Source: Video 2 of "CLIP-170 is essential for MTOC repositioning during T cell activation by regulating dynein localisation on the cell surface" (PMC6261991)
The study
The authors use live fluorescence imaging of Jurkat T cells, activated on antibody-coated glass, to ask what CLIP-170, its phosphorylation and the motor dynein do when the microtubule-organizing centre is repositioned. The kinase AMPK phosphorylates CLIP-170 at Ser-312.

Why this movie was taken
It compares CLIP-170 with and without AMPK inhibition, and adds a mutant that mimics phosphorylation. All cells express mEGFP-tagged CLIP-170 (shown in white), a protein that binds growing microtubule ends, and all are stimulated with anti-CD3ε/anti-CD28 antibodies on the dish. Left: wild-type CLIP-170 with vehicle (0.2% DMSO). Centre: wild-type CLIP-170 with 20 µM compound C, an AMPK inhibitor. Right: phosphomimetic S312D CLIP-170 with 20 µM compound C. TIRF imaging shows only the part of each cell close to the glass. One frame per second; the printed clock runs from 0 to 29 s. Scale bar 5 µm.

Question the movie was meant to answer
Do the distribution, shape and movement of the CLIP-170 signal differ between the three conditions, and if so, how?

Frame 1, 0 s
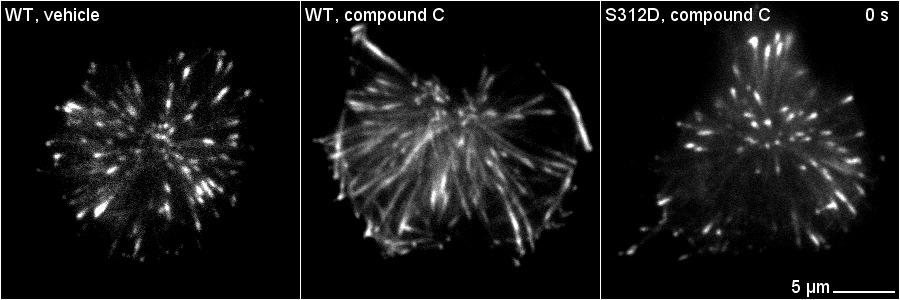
In each of these Jurkat cells, microtubules fan out from the organizing centre toward the edge of the contact the cell has spread on the activating antibodies. CLIP-170 normally binds the newly grown tip of each microtubule and is lost from the older lattice behind, so it marks growth as a short comet. It can also recruit dynactin, dynein's partner; dynein at the synapse is thought to pull on microtubules and draw the organizing centre there (PMC6608937). In other cells, AMPK phosphorylation of CLIP-170 is reported to control the speed of microtubule polymerization, probably by helping CLIP-170 let go. The experiment removes that kinase activity, then asks whether a phosphate-like charge at Ser-312 compensates.

The conditions already differ. In the vehicle cell, CLIP-170 sits in short, mostly radial dashes, as expected for growing ends. With compound C, wild-type CLIP-170 extends along long stretches of microtubule, some curving along the cell margin, although a few short patches remain near the centre. S312D stays in compact comets over a diffuse haze despite the inhibitor. That fits elongation through loss of Ser-312 phosphorylation, but a charge that simply weakens binding would look the same whatever the drug does. Slower release probably explains the streaks, but faster growth could also lengthen them, and high CLIP-170 expression alone can bundle microtubules (PMC8664194). One still of one cell per condition cannot show movement.

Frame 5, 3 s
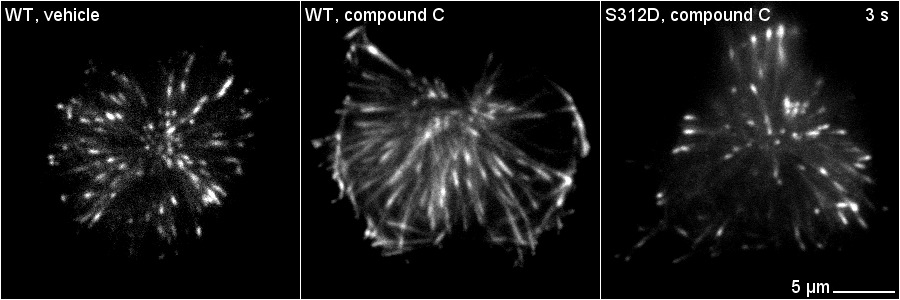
Microtubules keep growing outward in all three cells. In the inhibited wild-type cell, brighter CLIP-170 patches travel toward the margin within the streaks; one below the centre covers roughly 1 µm in 3 s, about 0.3–0.4 µm/s and a plausible speed for a growing end. New patches also brighten close to the centre. The streaks therefore seem to contain growing tips with a long tail of CLIP-170 behind them, rather than inert coated microtubules, which supports slow release. Faster growth remains possible until speeds are compared across cells.

The vehicle cell releases CLIP-170 quickly: its large peripheral comet nears the edge and fades by 3 s, probably because growth stopped there. By contrast, CLIP-170 on the curved margin microtubule of the inhibited cell dims but persists. S312D mostly keeps compact comets; a tight group appears above the centre, by new growth or entry into the TIRF layer, and a few thin central streaks show that the rescue is not uniform.

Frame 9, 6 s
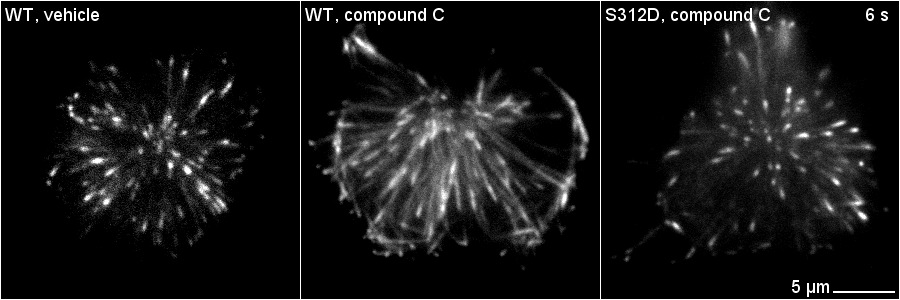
Growing microtubule ends keep moving outward in all three cells, and CLIP-170 mainly differs in how much remains behind them. In the inhibited wild-type cell, several brighter tips below the centre advance about 1.2–1.8 µm in 3 s, or 0.4–0.6 µm/s, slightly faster than my earlier estimate. Weaker signal stays along the paths behind them, and CLIP-170 persists on the curved margin microtubule, so the coating outlasts the tip's passage. One trackable vehicle comet moves at roughly 0.3 µm/s but leaves little tail. Faster growth may contribute to the streaks, but slow release seems needed too; two or three tracks cannot settle the speed question.

In the S312D cell, the tight group above the centre spreads into separate outward-moving comets, while new small ones appear around the organizing centre and the central streak fades. CLIP-170 is therefore turning over despite the inhibitor, strengthening the rescue. The organizing centre shows no clear shift over this interval.

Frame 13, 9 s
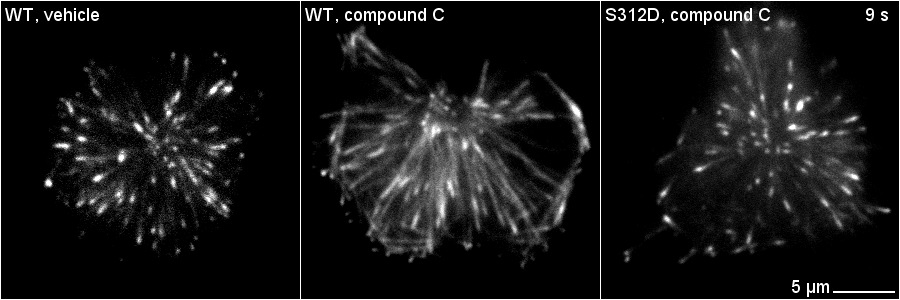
Microtubule tips in the inhibited cell grow at least as fast as with AMPK active, while CLIP-170 release still differs. Most vehicle comets that can be followed move outward at roughly 0.2–0.4 µm/s; tips in the inhibited cell cover a wider range, about 0.15–0.6 µm/s, and the fastest outrun the vehicle's. That argues against slowed growth here. Faster growth may lengthen some tails, but it does not explain why CLIP-170 persists on the curved margin microtubule and along radial ones, so slow release still explains the streaks better.

The vehicle cell gains and loses CLIP-170 within seconds: a patch left of the centre brightens in about 2 s, by new growth or entry into the TIRF layer, while a comet above it fades and a curved marginal chain breaks up into shorter dashes. Nothing so brief happens to the margin coating of the inhibited cell.

S312D keeps making small comets near the centre and moving others outward with little tail, so the rescue holds. No organizing centre clearly shifts.

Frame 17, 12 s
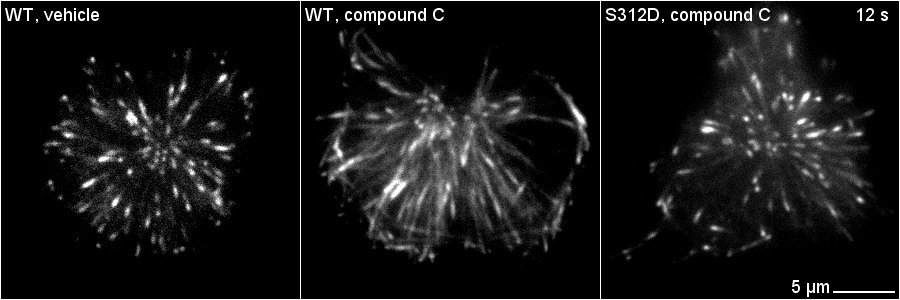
Microtubule tips keep growing outward with and without AMPK activity, and the contrast in CLIP-170 release persists. In the vehicle cell, several comets advance about 0.7–1.1 µm in 3 s, roughly 0.25–0.35 µm/s, with their compact shape kept. The patch that brightened left of its centre breaks into separate comets, one of which moves outward, so it probably held several overlapping growing ends.

In the inhibited wild-type cell, long streaks and the curved margin microtubule stay decorated. A pair of parallel patches toward its lower left margin brightens strongly while the leading edge of the clearer one advances about 1 µm in 3 s, roughly 0.3 µm/s. These are therefore probably growing tips at ordinary speed, although the brightening itself may include bundling or filaments settling closer to the glass. In its upper protrusion, decorated microtubules bend and separate, probably pushed by growth or cortical forces.

S312D releases peripheral comets while bright new ones gather on either side of the centre, so turnover continues despite the inhibitor. A few faint marginal lines remain. No organizing centre clearly relocates.

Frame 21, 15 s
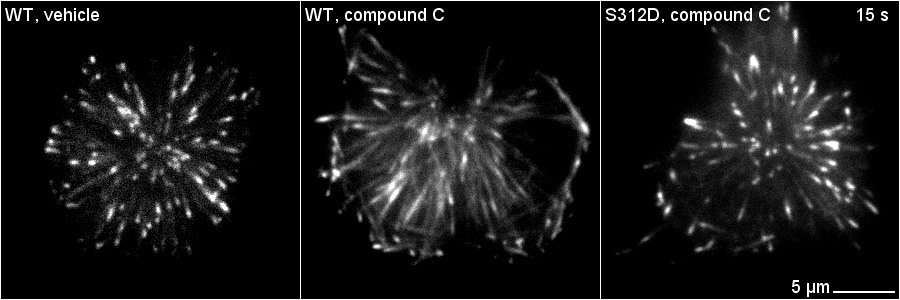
The phosphomimetic keeps CLIP-170 on growing ends without noticeably slowing growth. In the S312D cell, the bright comets left of and above the centre, each apparently two neighbouring tips, advance about 1.4–1.7 µm in 3 s, or 0.45–0.6 µm/s, while another nearer the centre moves at about 0.3 µm/s. That range overlaps my estimates for both wild-type cells, so the compact S312D comets probably reflect faster release rather than slower growth. Close to the centre, a new comet brightens and heads upward, and one on the right brightens as it travels, so CLIP-170 keeps loading onto ends despite the inhibitor.

In the inhibited wild-type cell, the parallel patches at lower left creep outward by roughly 0.4–0.6 µm in 3 s, slower than before, and their signals begin to run together. Slowed tips on neighbouring or bundled microtubules would explain this. A bright patch seems to shift about 1 µm along the curved margin microtubule, possibly a tip running over already coated lattice. Vehicle comets remain compact, several now clustering near the left and lower right edges. No organizing centre clearly relocates.

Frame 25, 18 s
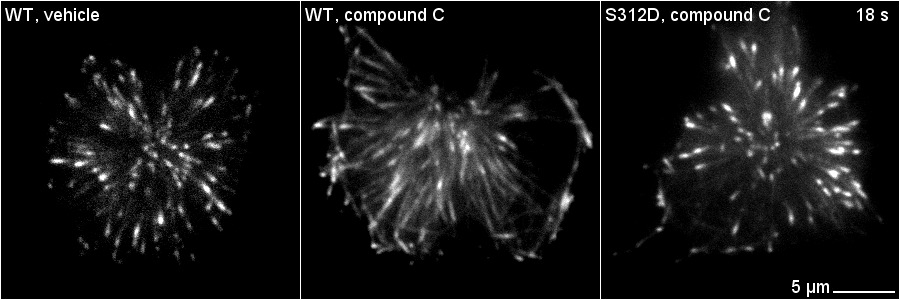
CLIP-170 keeps cycling on and off growing ends in the S312D cell despite the inhibitor. Its bright comet above the centre splits into two that diverge toward the edge, confirming that it held two neighbouring tips. A comet beside it brightens while advancing about 1.2–1.4 µm in 3 s, roughly 0.4–0.45 µm/s. The one nearest the centre moves only about 0.2 µm/s as it brightens and widens, perhaps because a second end joins it, so brightness here can reflect the number of tips as well as loading per tip. A beaded line persists along the lower margin, so release there may be less complete.

In the vehicle cell, the comets clustered at the left edge fade within about a second while others move in behind them, again showing fast release. In the inhibited wild-type cell, the two lower-left patches join into one streak whose leading edge advances about 0.8 µm by 17 s, then the streak dims while the surrounding lattice stays coated. CLIP-170 brightens on the lower part of the curved margin microtubule. No organizing centre clearly relocates.

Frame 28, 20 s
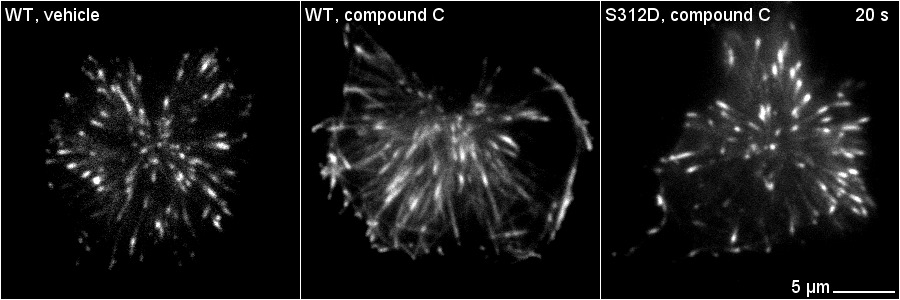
CLIP-170 continues to load onto growing ends and leave behind them in the S312D cell. The widened comet above the centre resolves into two parallel comets moving outward at about 0.3 µm/s, supporting the guess that a second end had joined it. Below the centre, two comets converge into a V and then a single spot, probably as neighbouring tips meet or cross. One longer streak reaches the left margin, either aligned tips or locally slower release.

In the vehicle cell, a comet near the left margin also advances at about 0.3 µm/s, while several spots at the edge brighten and dim within a second.

In the inhibited wild-type cell, the streaks persist. One right of the centre lengthens by well over 1 µm in 2 s, faster than my other tracks, so part of it may be filament settling into the TIRF layer. The lower part of the curved margin structure now shows parallel strands, so what I called one microtubule is probably a bundle. No organizing centre clearly moves.

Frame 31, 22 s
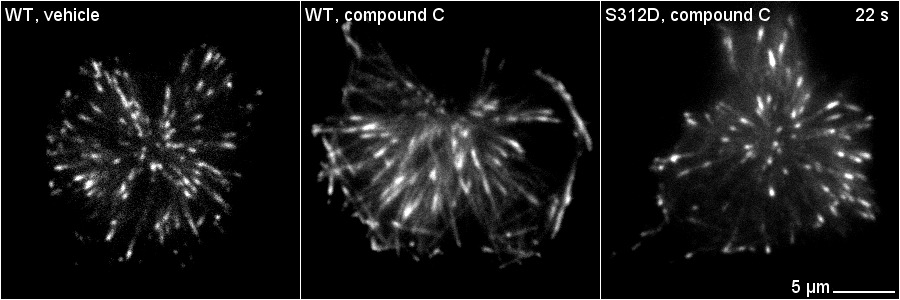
Microtubules keep growing at similar speeds in all three cells, while CLIP-170's persistence still differs. In the inhibited wild-type cell, the streak right of the centre now lengthens steadily by about 0.8–0.9 µm in 2 s and resolves into two parallel strands. That speed, just over 0.4 µm/s, is ordinary tip growth. It is much slower than the earlier jump, which probably did include filament settling into the TIRF layer or CLIP-170 loading along lattice already there. Bright patches below the centre advance at about 0.4 µm/s over lattice that stays coated.

The vehicle cell is less uniform than I implied. A comet above its centre advances at roughly 0.5 µm/s while trailing nearly 2 µm of signal, and a longer streak beside it joins following comets. Several tips probably share a path, though release may vary locally. Most other comets stay short.

In the S312D cell, the merged spot below the centre moves outward at about 0.25 µm/s, and the long streak at the left margin shortens to a compact patch, so release continues there. No organizing centre clearly moves.

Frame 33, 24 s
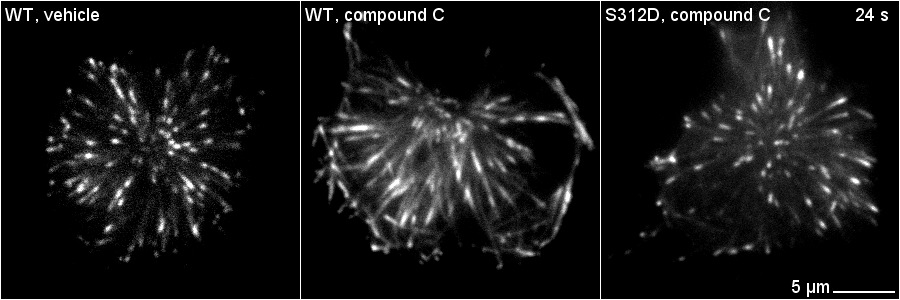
CLIP-170 release in the vehicle cell looks more uniform than I suggested, because its long signals come apart into separate comets. The comet above the centre with the nearly 2 µm tail resolves into two tips, the leader fading and the follower still advancing, so most of that tail was a second growing end. The streak beside it likewise breaks into a chain with gaps.

In the inhibited wild-type cell, the streak right of the centre grows on at about 0.5 µm/s and nearly meets the margin bundle, still coated along its length. Margin bundles may form as late-arriving tips turn along the edge, though this one has not turned yet. One thin streak above the centre shrinks to a spot, by release, shortening or leaving the TIRF layer.

S312D comets above the centre advance at about 0.4–0.55 µm/s and stay compact; one near the upper left edge fades. No organizing centre clearly moves.

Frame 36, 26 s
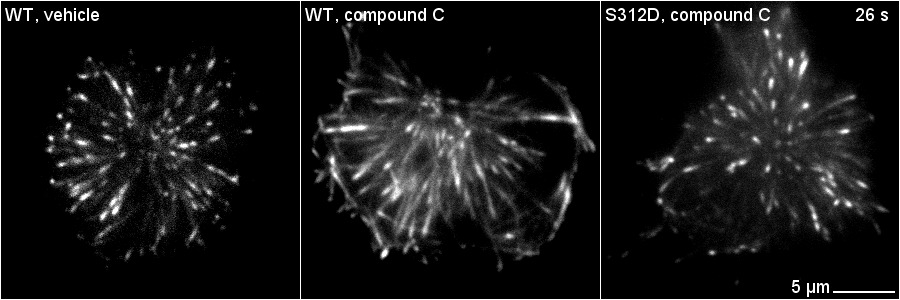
Microtubule tips keep growing outward in all three cells, while CLIP-170 still clears slowly mainly behind wild-type tips under AMPK inhibition. In that cell, the streak right of the centre has now reached the margin bundle. It has not visibly turned, so my idea that late tips build such bundles remains a guess. A bright streak near the left margin extends outward while its inner end moves less, as expected if CLIP-170 loads at the tip but lingers behind. Parallel tips below the centre advance at about 0.4 µm/s, so growth itself looks ordinary.

The vehicle cell again shows long signals to be several tips sharing a path: the streak below and left of its centre separates into neighbouring comets, one advancing at about 0.4 µm/s.

In the S312D cell, comets above the centre move at roughly 0.3–0.5 µm/s. Several crowd into a chain at lower right but remain separate spots, so closely spaced tips need not mean coated lattice. Beside them, one signal runs unbroken for about 2 µm, either tips in tandem or locally slower release, so compactness is not complete. No organizing centre clearly moves.

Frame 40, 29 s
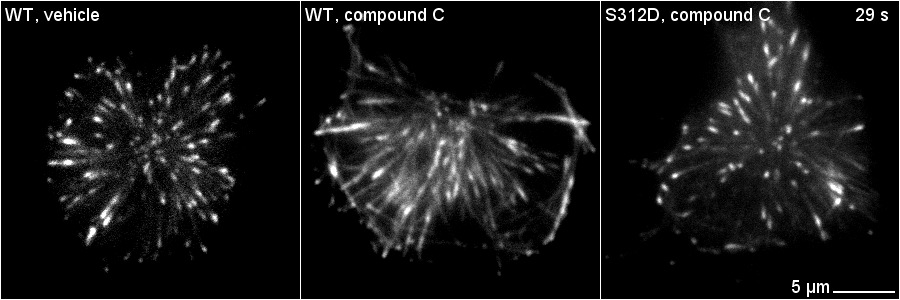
Over these last 3 s, microtubules still grow at ordinary speed in all three cells, and CLIP-170 release remains the main difference. In the vehicle cell, a lower-left comet and the pair behind it travel about 1.3–1.5 µm, or 0.45–0.5 µm/s, staying distinct, while small new comets appear around the centre.

In the inhibited wild-type cell, the left streak's tip advances about 1 µm while its inner end stays put, again showing slow release. The streak right of the centre appears to run straight across the margin bundle, so this tip gives no support to my idea that late tips turn to build it.

S312D comets upper left of the centre move outward compactly. The lower-right chain has condensed into a bright clump, probably crowded tips, though local coating is possible.

Overall, CLIP-170 stays longer on microtubules in the inhibited cell without visible slowing of its moving tips. Compact S312D comets fit a role for Ser-312 phosphorylation in release but do not prove it. Single cells and 29 s without clear organizing-centre movement cannot show how this affects repositioning.

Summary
Microtubules radiate from the organizing centre of each Jurkat cell toward the edge of its contact with the glass. CLIP-170 loads onto growing tips, and how fast it lets go helps set the length of the signal behind them. In the vehicle cell, it forms short, mostly radial comets from 0 s. They move outward, fade near the edge and are replaced throughout, and longer signals at 22 s separated into several tips by 24–26 s. In the inhibited wild-type cell, CLIP-170 coats long stretches of radial and marginal microtubules from 0 to 29 s, while brighter tips advance over them. The S312D cell keeps mostly compact comets despite the inhibitor, splitting and spreading at 18–22 s, with some lines along its lower margin. Outward-moving tips share a median speed of about 0.3 µm/s in all three cells (0.29, 0.29 and 0.27), mostly 0.15–0.4 µm/s, with a faster minority reaching 0.5 µm/s in the inhibited cell. Slower release therefore probably explains the streaks better than altered growth. No organizing centre clearly moved in 29 s.

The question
Yes for these cells, though the cause is not settled. Distribution and shape differ: compact comets with vehicle, long coated streaks and marginal bundles with compound C, and mostly compact comets with S312D. One micrometre behind a moving tip, the signal above local background falls to about 20%, 31% and 16% of its peak, respectively. Movement differs mainly in persistence. After 3 s, fluctuations in CLIP-170 signal keep a correlation of about 0.25 in the inhibited cell but 0.07–0.08 in the others. About 58% of its trackable patches hardly move, against 25–28%, though most of these lie in its outer region. Moving tips are not slower, even though AMPK phosphorylation of CLIP-170 is reported to control polymerization speed in other cells.

The S312D cell is consistent with loss of Ser-312 phosphorylation causing much of the streaking, but it does not establish it. In a companion movie from the same paper, non-phosphorylatable S312A comets move more slowly (about 0.17 µm/s, against 0.24 in its wild-type neighbour), which the compound C cell does not reproduce. An unstimulated wild-type cell there also shows streaks without the drug, so cell state or expression may matter; high CLIP-170 expression bundles microtubules (PMC8664194), and compound C has effects independent of AMPK (PMC3454318, PMC7059800). One cell per condition, without S312D in vehicle or matched expression, cannot separate these. The movie measures neither phosphorylation nor release directly, and does not test dynein or repositioning.

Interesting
First, tips stay brighter than the coated lattice in the inhibited wild-type cell (9, 22 s). Unphosphorylated CLIP-170 may therefore still prefer growing ends, perhaps through EB1. I am moderately sure; two-colour EB1 imaging and photobleaching of tip and lattice would test it.

Second, microtubules in the inhibited cell converge near a notch in its upper edge, leaving a sparse sector beside the right margin bundle (0–29 s), whereas the vehicle array is nearly central. Repositioning may be incomplete, or this cell may simply have spread unevenly. Confidence in the cause is low; following a labelled centrosome from first contact in many cells would test it.

Third, CLIP-170 marks lines along the lower margin of the S312D cell (18, 22 s) while its comets elsewhere stay mostly compact. Bent or bundled marginal microtubules may retain CLIP-170 locally, or tips may crowd there. I am unsure; imaging tubulin and EB1 with S312D, with and without inhibitor, would separate these.

